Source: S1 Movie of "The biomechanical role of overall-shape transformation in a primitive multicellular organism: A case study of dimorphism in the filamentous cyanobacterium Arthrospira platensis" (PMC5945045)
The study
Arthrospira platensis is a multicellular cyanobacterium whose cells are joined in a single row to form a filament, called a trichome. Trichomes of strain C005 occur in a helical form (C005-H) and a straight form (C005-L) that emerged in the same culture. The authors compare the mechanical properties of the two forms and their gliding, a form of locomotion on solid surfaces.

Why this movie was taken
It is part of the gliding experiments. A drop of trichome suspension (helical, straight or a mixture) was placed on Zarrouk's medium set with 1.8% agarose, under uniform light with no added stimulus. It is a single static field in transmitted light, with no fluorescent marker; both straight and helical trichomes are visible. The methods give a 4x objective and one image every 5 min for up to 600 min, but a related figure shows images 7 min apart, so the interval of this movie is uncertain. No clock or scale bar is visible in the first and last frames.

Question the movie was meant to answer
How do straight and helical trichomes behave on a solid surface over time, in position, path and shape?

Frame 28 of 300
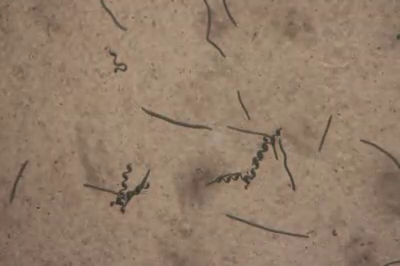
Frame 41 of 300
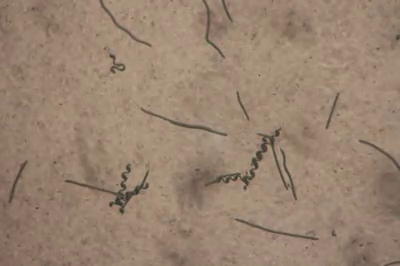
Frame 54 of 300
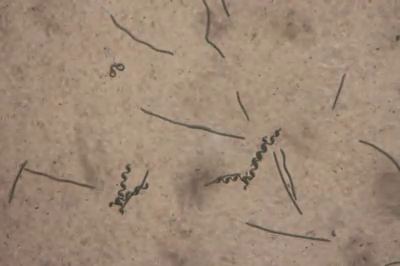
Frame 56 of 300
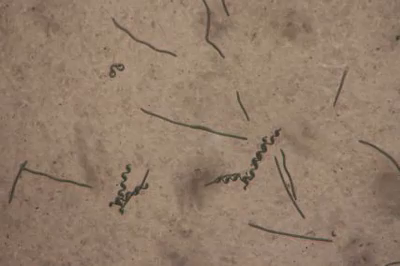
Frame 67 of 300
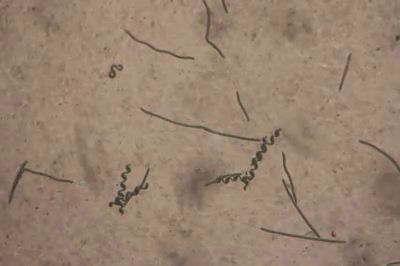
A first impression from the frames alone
A lone helix shuttles along its own contour: S-curl, ring, figure-eight, then ring again. The frames show the helix go from a wave to an S-shaped curl (56-68), one ring (77-85), a second loop that grows, draws back and regrows (94-117), then one ring again (127 on). One loop fills as the other empties, which looks like the cell row sliding along its own path. Flattening of Arthrospira helices into spirals on drying solid medium is known, but simple flattening would not be expected to go back and forth. I infer that the helix has a working, reversible gliding motor, and that its curvature turns thrust into winding instead of travel. That would place the difference between forms in geometry rather than in the motor.

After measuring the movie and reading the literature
Coiled cyanobacterium shuttles along its own curved path
One lone coiled filament of the spirulina cyanobacterium, which seems merely to squirm in place, at times slides lengthwise along its own curve, reverses, and moves from one ring into another at about the speed of three straight neighbours.

The decisive tests, a marked cell and a dead or inhibited helix, cannot be run on this file, and only one isolated helix exists. What follows is about that one trichome.

It looks as though it merely squirms, but in part it behaves like a train on a curved track. From rest as a flattened wave, its upper end hooks into a small ring while its lower end withdraws; then the shapes run backwards and the lower end advances (frames 30-41). The lower arm shortens at 1.2 and then lengthens at 2.0 pixels per frame, while total length stays about 40-43 up to frame 40. The helix winds into one ring, sends out a second loop, draws it back, regrows it and finally drains the first ring into the second, about seven pixels away.

That final transfer is well supported: one loop loses 1.97 pixels of strand per frame while the other gains 1.87, and the tail runs round the emptying ring. The earlier exchange is not. At 96-102 the second loop shrinks without a measurable gain in the first, and frame-by-frame changes there do not oppose each other (+0.17). Hidden overlaps may explain this, but the small loop also swings sideways, so some bending or slip is real.

The best explanation is reversible gliding along the body's own path. Contour speeds of 1.2-2.3 pixels per frame bracket the 1.6-1.9 of three straight neighbours, whereas the helix's centre moves only about 0.25 through most of the sequence. Passive drying does not predict a retraced reversal, though no control excludes it.

That geometry rather than the motor separates the two forms remains an inference. The helix rests early and its outline is still after frame 127; how often or how forcefully its motor runs was not measured.

The authors saw much of this. They write that helices here deform and waste propulsion, and they favour shape while leaving physiology open. Figure 5 shows this helix as wave, S-curl and ring but skips the shuttling. Figures 4 and 6 follow position, and S1 Fig is elasticity only.

Phormidium filaments already go back and forth on fixed trails and form spirals in which one part tightens as another relaxes; Lyngbya turns right on fresh gel and backtracks its slime trace. Here 5 of 5 advancing ends, four from one helix, hook the same way: suggestive only. I class this as a new case of known gliding behaviour, useful chiefly as a warning that position-based speeds can miss motion along a coil.

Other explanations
1. Elastic bending or twist relaxation without travel along the contour: about 12%. Fits 97-110; does not fit opposite tip motion at constant length (29-40) or a tail running round a fixed ring (118-124).
2. Passive flattening on drying gel: about 5% as main cause. May set the flat shape; does not predict a retraced reversal. Untested here, as humidity is unknown and there is no dead control.
3. Dragging by straight trichomes: about 1%. Contact ends by about frame 10; none in 28-135.
4. Drift, focus or compression: about 1%. Shifts are at most about 0.3 px in 80-120 and nearby specks stay put.
5. Two short trichomes: about 1%. One strand is traced in 22-40; overlaps in the later rings are not resolved.

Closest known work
Nearest, opened: PMC4284469 (Phormidium sp. KS). Filaments go back and forth on the same trail, curve on virgin agar and form spirals in which one part relaxes as another tightens. Left as new: a resident helix of Arthrospira, one ring-to-ring transfer of a single coil, and contour speed beside straight trichomes of the same strain (n = 1 helix, 3 straight).
PMC12956854 (Lyngbya, opened in passages): right turns on dry gel, backtracking on the slime trace after reversal, then right turns again. Same logic; differs in species and in filaments straight when hydrated.
PMC5945045 (source, opened): same helix; curling and wasted propulsion reported; no contour motion.
PMC12286601 (Fluctiforma, opened in passages): reversals, buckling, plectonemes, ends moving independently; not helical.
PMC11178357 (opened in passages): self-buckling of gliders; no helical trichomes in those passages.
PMC10581220 (abstract only): collective disk-like vortices.

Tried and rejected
Loop exchange as a frame-by-frame test over 86-126: weakened, since lagged correlations are as strong as zero lag and 96-108 gives +0.17; kept for 108-125 only. First crops missed the helix and the left-cluster ring; redone. A tail-speed fit with a badly placed circle gave 3.7 and -5.6 px/frame and was discarded; profiles with three centres agreed. Tracking of the 'left', 'bottom' and 'mid' gliders jumped between objects and was not used. An endpoint-only arc speed was replaced by fits. Rotation inside the final ring cannot be tested, as a uniform ring has no landmark.

